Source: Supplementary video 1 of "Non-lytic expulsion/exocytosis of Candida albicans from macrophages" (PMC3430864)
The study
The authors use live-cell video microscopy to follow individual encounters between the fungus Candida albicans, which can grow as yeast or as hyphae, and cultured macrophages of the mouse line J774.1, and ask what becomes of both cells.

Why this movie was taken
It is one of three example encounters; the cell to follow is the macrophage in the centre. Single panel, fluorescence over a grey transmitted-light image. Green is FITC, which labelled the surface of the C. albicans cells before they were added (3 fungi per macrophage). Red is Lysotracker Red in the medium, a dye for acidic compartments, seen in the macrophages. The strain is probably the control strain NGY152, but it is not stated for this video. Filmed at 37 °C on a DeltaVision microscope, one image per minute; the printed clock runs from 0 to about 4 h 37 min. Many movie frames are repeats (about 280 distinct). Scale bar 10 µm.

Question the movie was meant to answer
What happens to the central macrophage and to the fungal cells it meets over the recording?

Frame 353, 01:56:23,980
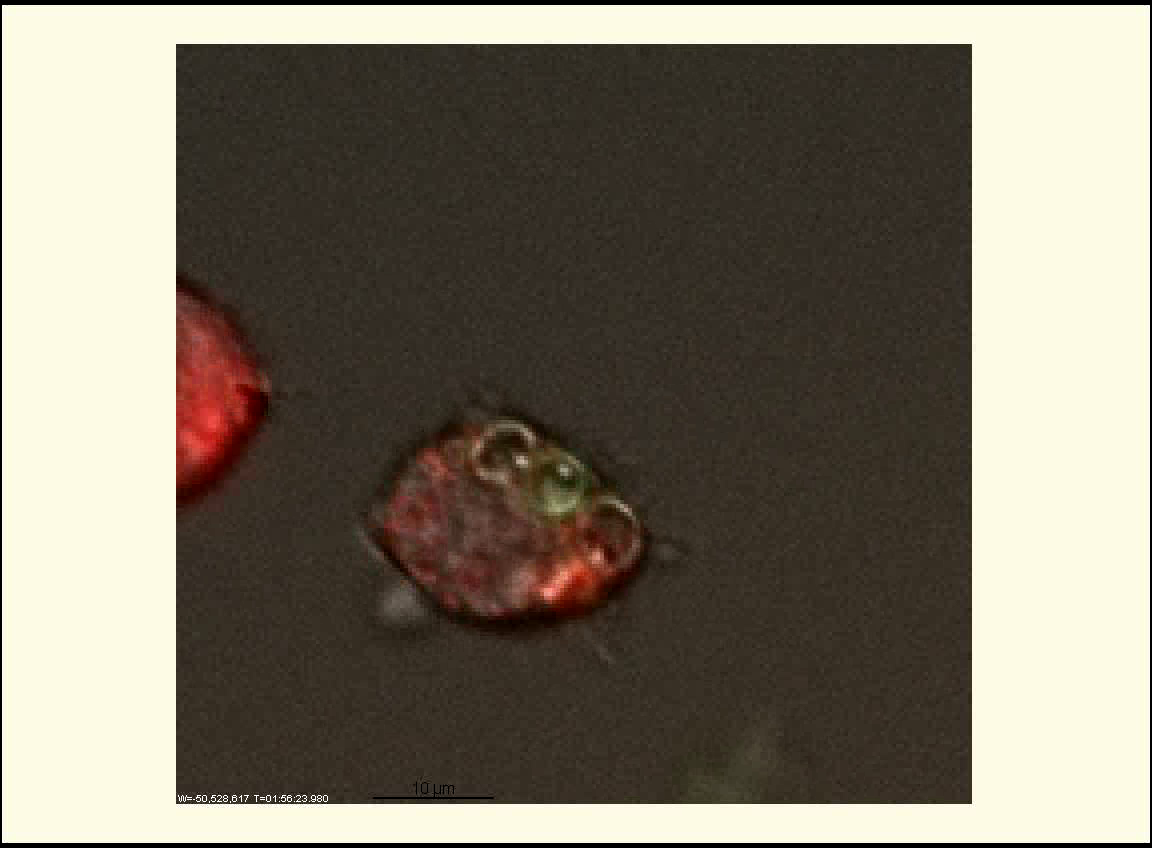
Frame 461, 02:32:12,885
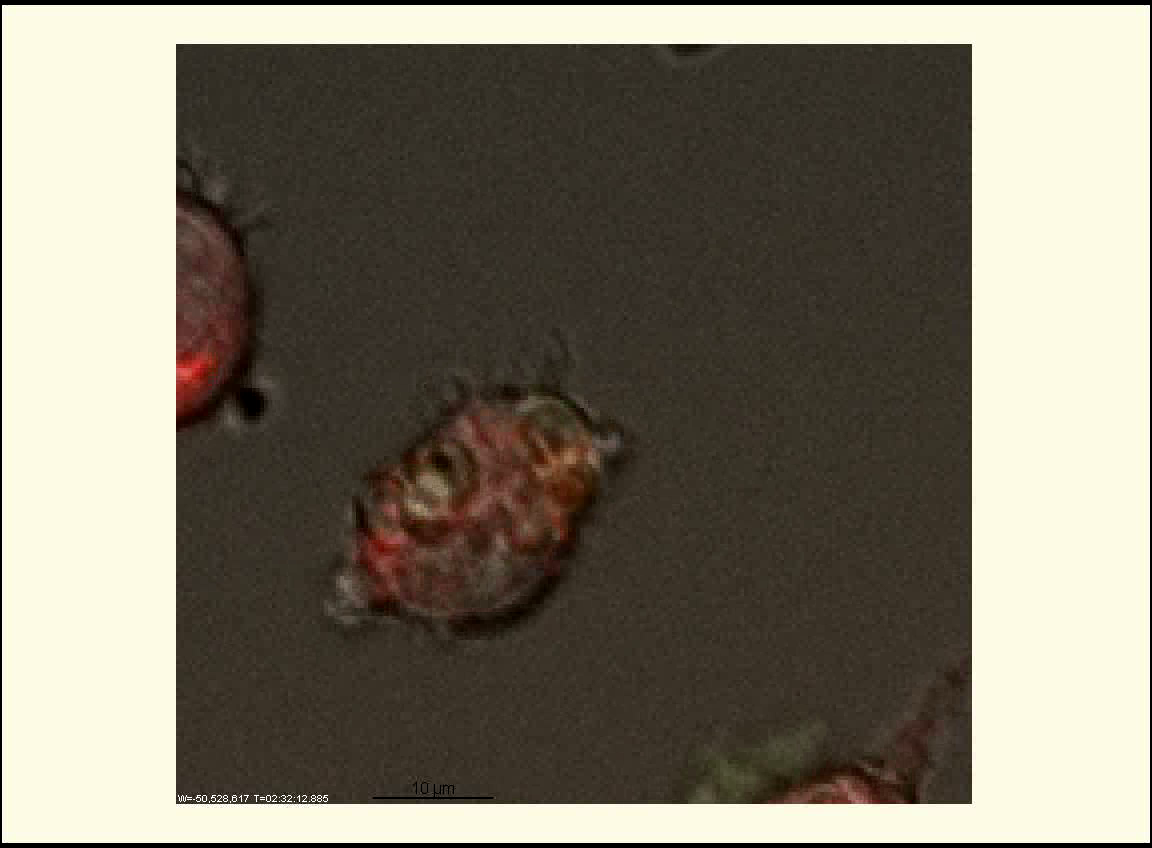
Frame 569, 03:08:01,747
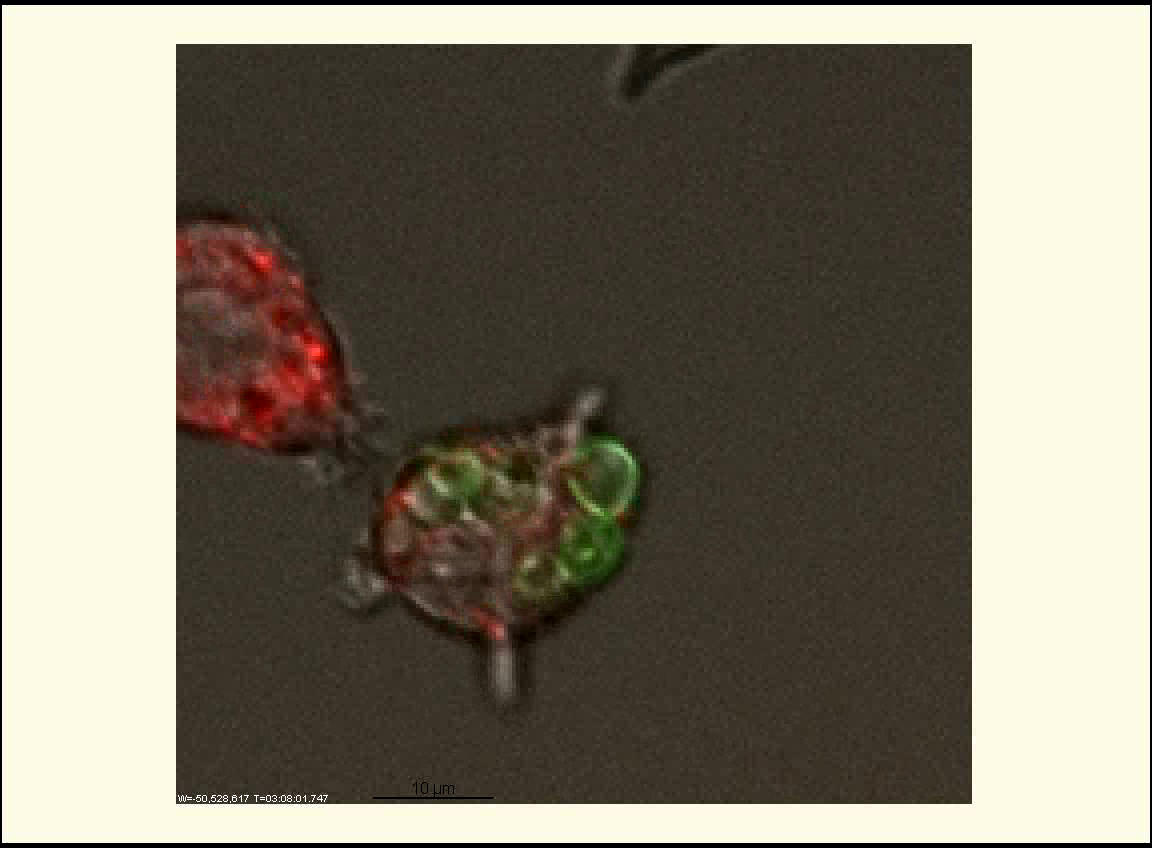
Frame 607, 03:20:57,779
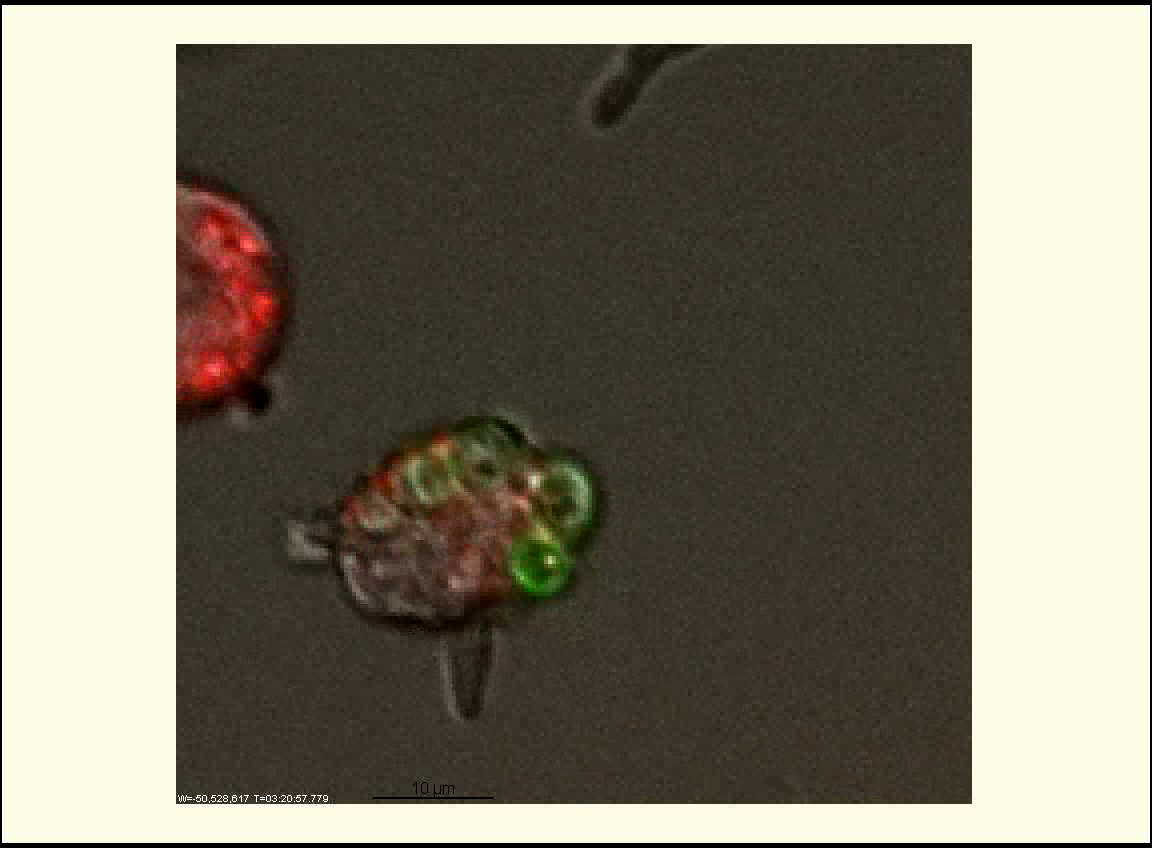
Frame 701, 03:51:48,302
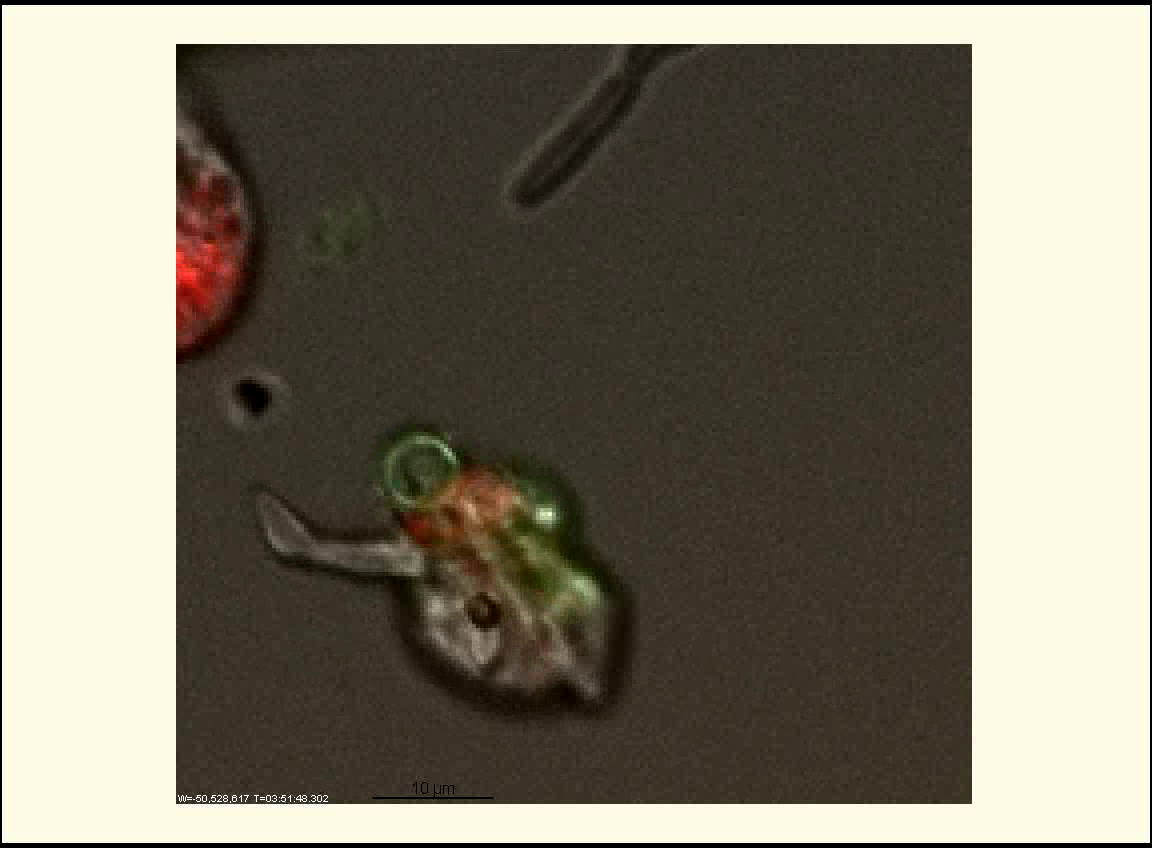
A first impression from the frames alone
FITC flashes at opposite ends of the cell coincide before the lasting rise. Seen: according to the notes, yeasts captured separately and lying at opposite ends brighten in the same image at about 163 min, dim within two minutes, brighten again near 166 and 173, and stay bright from about 180. Lysotracker falls stepwise while the neighbour stays bright. Established: FITC is quenched by acid, and other work reports pH flashes from phagosome tearing. Inference: independent tears should not be synchronous. A shared compartment, cell-wide failure of proton pumping, a calcium or energy crisis, or pore formation would fit better. A lamp or exposure change is not fully excluded because no free FITC object is in view.

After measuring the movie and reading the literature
Separately swallowed fungi flash acid loss together
In one macrophage, fungi lying at opposite ends and swallowed on different occasions brightened or dimmed in the same one-minute images in all seven clear events from 163 minutes on, most likely because they lost and regained surrounding acid together, whereas three of four earlier events involved only one group of fungi.

What cannot be tested comes first: the movie has one followed macrophage, no lumen or damage marker and no calcium reporter. The timing is measured; the cause is inferred.

Acid quenches FITC and concentrates Lysotracker, so a green flash with red loss reads as escape of acid. Such flashes before permanent rupture are published for single Candida phagosomes and attributed to torn, repaired membrane (PMC6134096). The question was whether flashes at opposite ends of this cell are simultaneous.

They are, at one-minute sampling. All seven clear events from 163 min are shared: brightenings at 163, 166, 173 and 180 min, and dips at 214, 216 and 220-222 min. At 160-182 min the ends correlate at 0.98; no time shift exceeds 0.50. The glow sits on separate yeasts. Background and neighbour green stay flat, and the relation to focus is weak (0.38, p=0.057). No free labelled object was in view for the first bout, so the lamp is excluded there only indirectly; at 220-222 min an unrelated green object does not follow the yeasts.

Were the yeasts always coupled? Mostly not. At 74 min only the 15-20 min uptake flashed, and at 116 and 118 min only the older yeast did. But at 33.8 min both groups brightened together while a free yeast stayed steady. So three of four earlier events were group-specific, against none of seven later. This is a tendency in one cell, not a clean switch.

Red falls from 31.5 to 23.3 in the left fungal zone; the right fall, 22.3 to 18.4, is within scatter. Bright red spots elsewhere persist, though non-fungal red declines mildly. This disfavours general pump failure or energy collapse, but not a brief pulse acting on stretched phagosomes.

I favour, narrowly, linked fungal compartments (0.4) over a cell-wide trigger (0.38). For linking: the early separate flashes, the steady left/right ratio in large flashes (0.61-0.66) and a faint line across the cell at 157-164 min. Against: the early shared event, uncorrelated levels at 184-212 min (r=-0.38), opposite changes at 183 min, and no visible bridge.

The source paper describes only growth and rupture; its two stills show other videos. What remains new is the shared timing, not the flashing. Eight searches found no report of it, but Westman's movie was not viewed. Ratiometric imaging every few seconds, with a tracer in one phagosome and a calcium reporter, would decide.

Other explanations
1. Cell-wide trigger opening separate phagosomes together (calcium wave, volume or traction pulse, membrane pore). For: exact 1-min synchrony; total red falls; the already shared event at 33.8 min. Against: 3 of 4 early events in one group. A general pump or energy failure fits worse, because bright non-FITC red spots persist and the fungi re-acidify within 1-2 min, but a mild non-FITC red decline is present. ~0.38.
2. Both compartments open to the medium through hyphal breaches. For: spikes appear from ~171 min. Against: the first flash precedes visible outgrowth; repeated re-dimming needs resealing. ~0.1.
3. Lamp, exposure or display. Against: background and neighbour steady; a free yeast or debris steady at 33.8, 74, 116-118 min; an unrelated green object does not follow the 220-222 min dip and recovery. That object does vary by about a third in 214-227 min. For 163-182 min the exclusion is indirect. ~0.06.
4. Focus or deconvolution: weak positive, non-significant relation (0.38, p=0.057). ~0.04.
5. Chance coincidence of independent tears: against 7 of 7 shared events. ~0.02.
6. Light damage may contribute; not testable.

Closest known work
Nearest: PMC6134096 (Westman 2018, opened in passages). Same: FITC-labelled C. albicans in macrophages; repeated reversible 'pH flashes' (up to 6 per phagosome) about 3 h after infection, before lasting rupture; explained by hyphal stretch, tears and repair. Differs: each trace is a separate phagosome with variable patterns; the passages read do not ask whether phagosomes of one cell flash together. Its Fig. 6 image and Movie S4 were not viewed, so synchrony could be visible there. Left as new: shared timing at opposite ends of one cell, and shared re-dimming after the lasting rise.
PMC7713255 (opened in passages): phagosomal calcium release recruits lysosomes; no synchrony found.
PMC10581180 (opened in passages): lysosomal repair and hyphal folding; no flashes found.
PMC3953444 (opened in passages): FITC/Lysotracker ratio in fixed cells; no flashes found.
PMC8755444 (search abstract only): candidalysin-induced calcium oscillations in epithelial cells, relevant to rival 1.

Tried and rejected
Lamp or exposure; focus; repeated frames; glare from one object.
Withdrawn after re-checking: 'earlier flashes were never shared', because the 33.8 min rise is shared and real; and 'Lysotracker steps down clearly at both ends', because only the left zone is outside scatter.
Not resolved: the brightest left point moves between the two adjacent left yeasts (x 242-283), so the yeast taken up last cannot be scored separately. The red rise in the single 163 min image (left zone 33->36, right 25->23) is not interpreted. The red jump at 188-195 min is the neighbour entering the window. A check ran out of memory.

